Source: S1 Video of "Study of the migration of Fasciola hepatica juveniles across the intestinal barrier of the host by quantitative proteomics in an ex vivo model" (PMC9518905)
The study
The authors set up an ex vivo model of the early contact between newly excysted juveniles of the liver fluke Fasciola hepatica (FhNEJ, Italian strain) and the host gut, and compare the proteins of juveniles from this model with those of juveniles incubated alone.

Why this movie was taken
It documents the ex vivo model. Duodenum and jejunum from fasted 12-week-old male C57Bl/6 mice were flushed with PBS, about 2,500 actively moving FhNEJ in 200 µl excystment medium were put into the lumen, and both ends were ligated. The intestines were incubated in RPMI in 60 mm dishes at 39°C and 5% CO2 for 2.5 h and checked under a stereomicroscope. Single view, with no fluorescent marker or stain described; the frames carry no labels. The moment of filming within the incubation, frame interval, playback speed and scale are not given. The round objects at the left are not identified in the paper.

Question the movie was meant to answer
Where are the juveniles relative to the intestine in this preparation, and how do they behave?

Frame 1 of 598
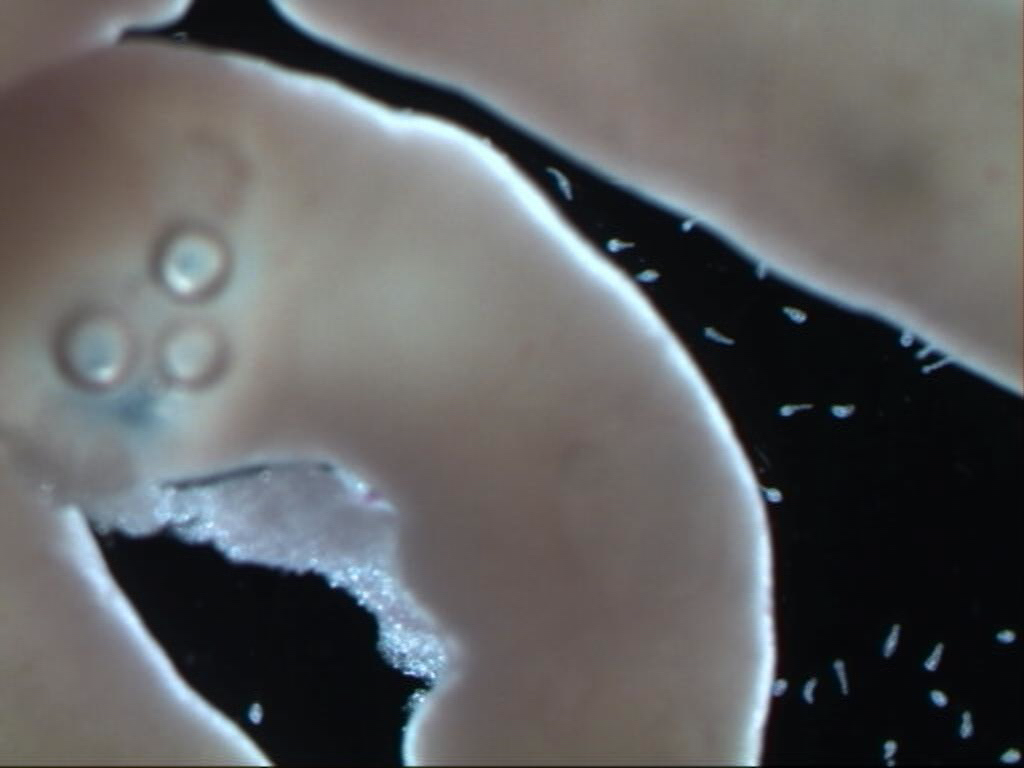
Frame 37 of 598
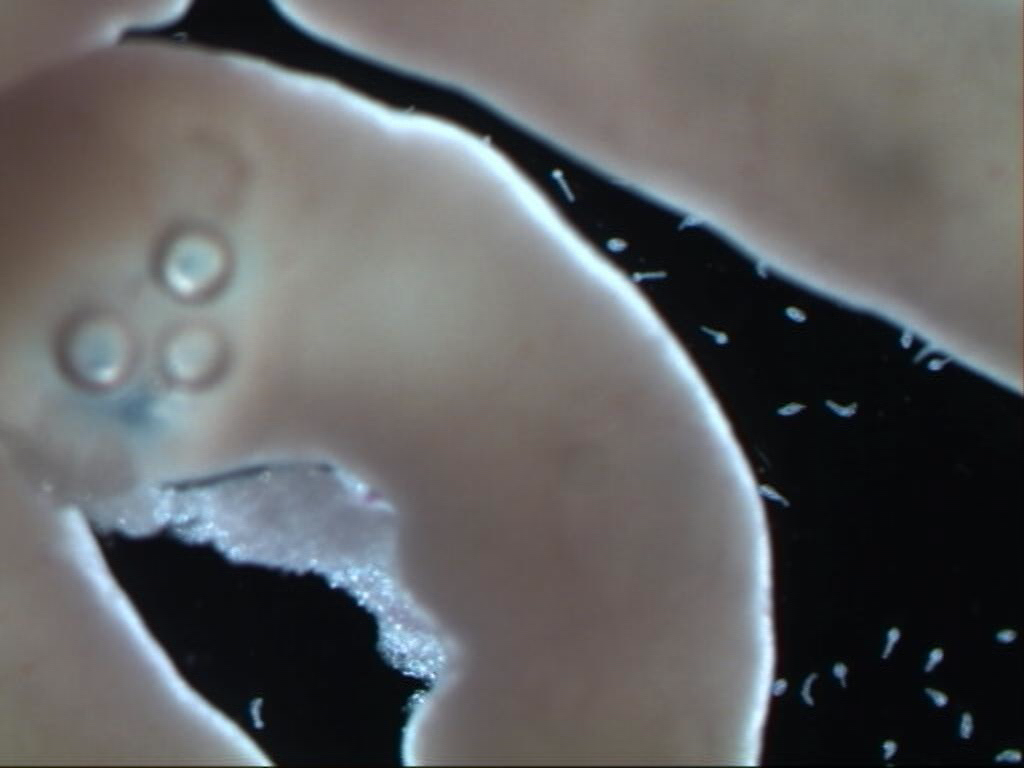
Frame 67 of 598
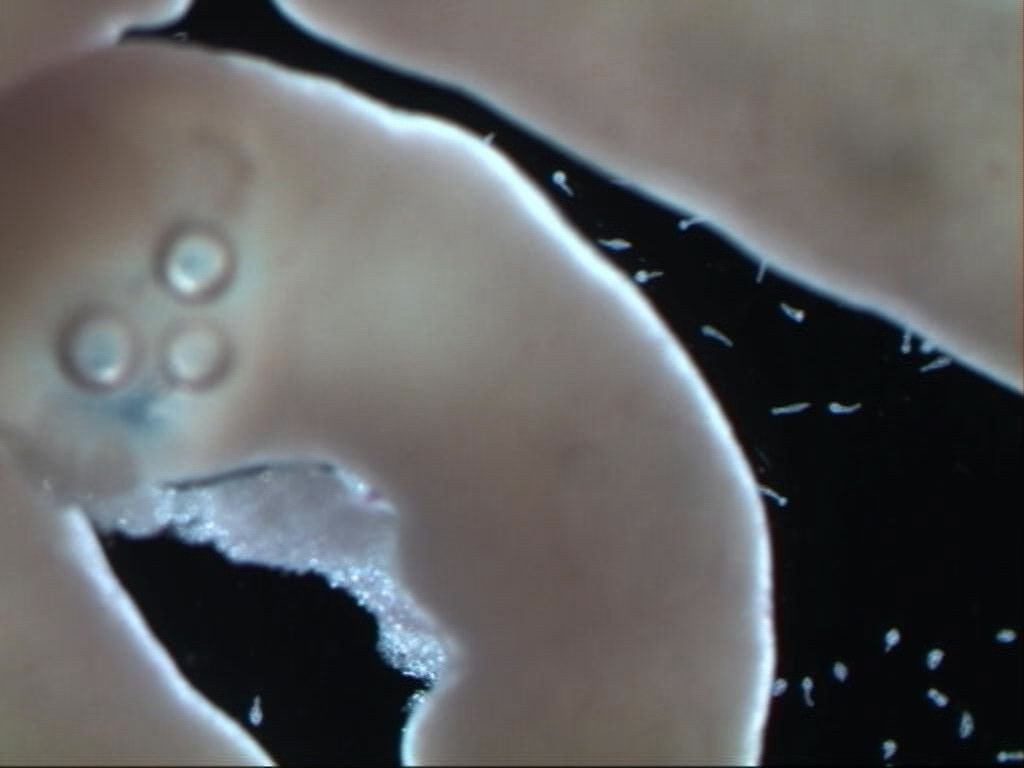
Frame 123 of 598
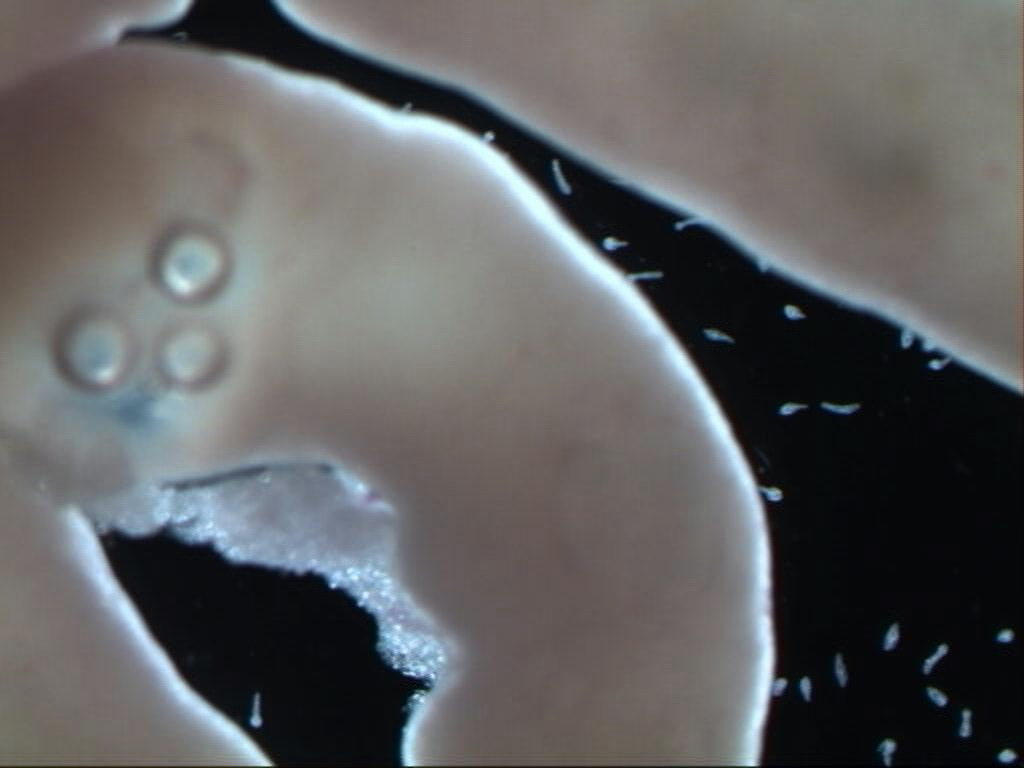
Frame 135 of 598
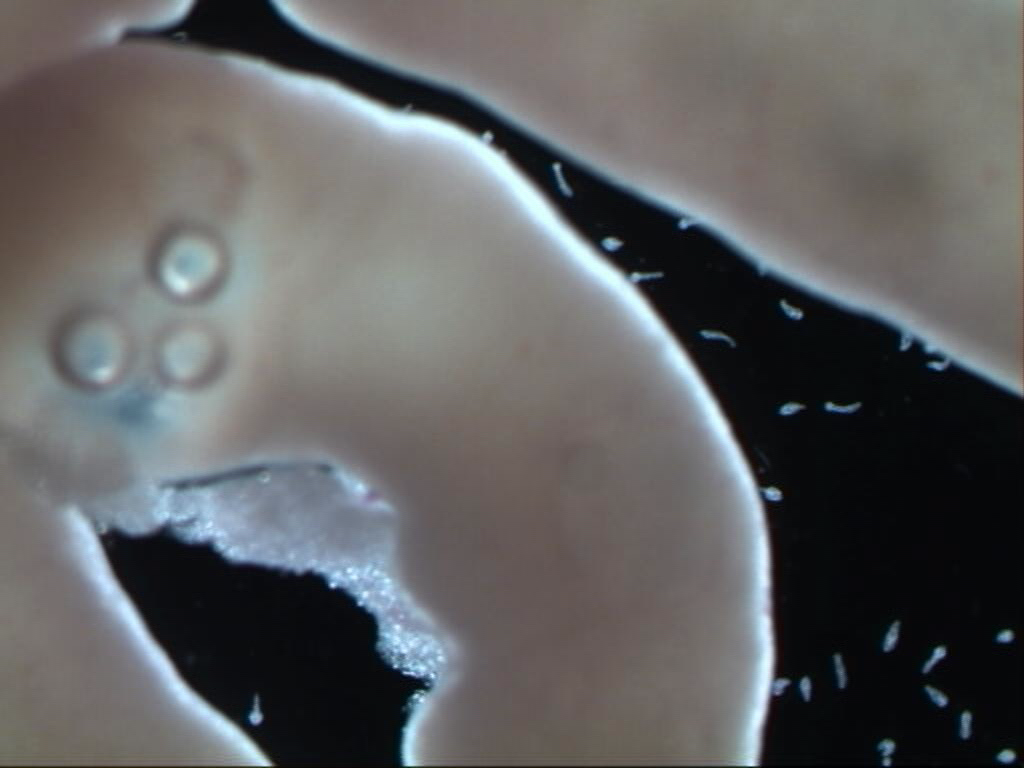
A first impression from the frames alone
Worm polarity may predict which juveniles appear at the gut edge and which vanish. The worm that is lost knobs on its gut side, reaches less far in successive strokes and slips behind the edge. The two bodies that come into view (one increasingly exposed through 392, the second clear by 460-477) knob at their free tips, in the medium. If worms creep toward the swelling end, one rule accounts for both: knob-inward worms go under or into the loop, knob-outward worms come out. Some juveniles outside may therefore be approaching gut tissue again, so a count of worms outside need not rise only through exit. The view cannot separate passage through the wall from crawling beneath the loop. The second body appears right beside the first, which would fit a shared route or a group already under the loop.

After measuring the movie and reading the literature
Young liver flukes crawl toward their swelling end
In one film, 11 of 11 freely moving young liver flukes crept toward the end that swells as the body shortens, and most flukes at the gut edge fit the same rule, but the film cannot show whether any of them enters or leaves the gut wall.

The first reader proposed that juveniles creep toward their swelling end, so that at the gut edge inward-swelling worms vanish and outward-swelling ones appear.

What could not be tested comes first. There is no second movie, no view from below or the side, and no section at these sites. An automatic polarity score also failed to back half of the edge story: it found no polarity for the first emerging body, whose strip touched the other loop, and the opposite sign for the second. Their outward knobs rest on looking at frames.

The loss is firm. The lost worm carries a bright knob against the gut and a thin peg outward, scores inward by number (-2.15 px), and reaches less far in successive strokes (28, 24.5, 19, 14.2, 6 px) until a nub remains near frame 443. The edge beside it varies only about 1-3 px, and no frames are spliced or repeated. Both emerging bodies do grow into view, the second from a bump already present at frame 1.

The rule itself is best tested where no gut interferes. Of 12 long-tracked free juveniles, 11 moved more than 5 px, and 11 of 11 went toward the end that is heavier while the body shortens; polarity in one half of the movie predicted displacement in the other, 11 of 11 both ways. The worms share an upward tendency, which flatters that result. With it removed all 11 stay positive, but two are near zero; the mean cosine is 0.77 against 0.16 when shuffled. During lengthening the heavy end is usually the rear, so a single still can mislead.

At the edges, 9 worms could be scored by eye: 6 fit clearly, 2 weakly (the second emerging body, and A on a loop that itself moves), 1 does not (B). Three receding worms score inward by number (lost, neighbour, A), C scores outward, D barely. One knob-outward worm, E, frees its hidden tail by frame 320. C's tail stays hidden and D stops advancing.

This is best read as ordinary fluke creeping: extend, hold, swell, draw up the rear. Which end is anterior, and whether a sucker grips, is inferred. Going beneath or behind the loop is likelier than entering it, but neither is seen; nor is passage through the wall by the emerging pair. The paper reports outward crossing and, in the passages and Figs 1, 7 and 8 examined, neither polarity nor return. Forward locomotion of these juveniles is already published. What remains is modest: a heading cue, and a caution that worms cross the visible edge both ways, so one protruding there is not by itself proof of exit.

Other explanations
1. Loop displacement or drift: <5% for the curved loop, where the edge varies about 1-3 px against about 25 px of recession, with loss and gain on one margin. It does affect the upper loop, which bulges at about 120-200 and confounds worm A.
2. Medium flow: about 5%. Worms move in opposing x directions (+14.8, -13.8 px), but there is a shared mean of -9 px in y. Only one of three speck windows was usable (faint; moved <=0.4 px); the other two contained worm or tissue and are void.
3. Focus or glare hiding worms: <5%; the glare band is steady and neighbours stay visible.
4. The lost worm penetrates the serosa from outside: about 10%; compatible, no positive evidence.
5. The emerging pair is completing passage through the wall, as the caption implies: about 20-25%; not separable from creeping out from beneath.
6. The edge rule is partly the viewer's eye (polarity read to fit the outcome): about 20% for the emerging pair, given; less for the receding worms, which the number supports.
7. Circular scoring of free worms: low, by the split-half test.

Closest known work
Nearest opened: PMC13722327 (passages): F. hepatica NEJ contract on the spot, show forward locomotion or stay still. Same animals and movements; it does not, in the passages read, tie heading to the swelling end or look at a gut edge. Left as new: only a per-worm heading readout (11 of 11 free movers) and its partial match to loss and gain at the gut edge. Others: PMC8698070 (opened at passages) uses motility and peristaltic movement as viability criteria, no direction. PMC6691982 (opened at passages): chemotactic migration of Clonorchis juveniles, no swelling-end rule in passages returned. PMC12462368 (opened at passages): gut interaction, no return to serosa in passages returned. PMC10179147 (not opened; abstract opening). PMC9518905 (source, opened): exit only. Extend-grip-draw-up creeping of trematodes is textbook knowledge, not checked in a source here.

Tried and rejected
Wrong row offsets for the lost worm and pair and a missed crop, redone. Strip A in a check missed the worm and was remade in a check. Strip B mixes edge motion; not used as a number. Some upper-loop edge traces hit worms or left the window; not used. Heavy end over all phases rejected because it reverses during lengthening. Two of three speck windows void. The automatic edge polarity score was run as a check on the eye; it supports the three receding worms and C, is weak for D, null for body 1 and B, and opposite for body 2. E was not scored automatically.

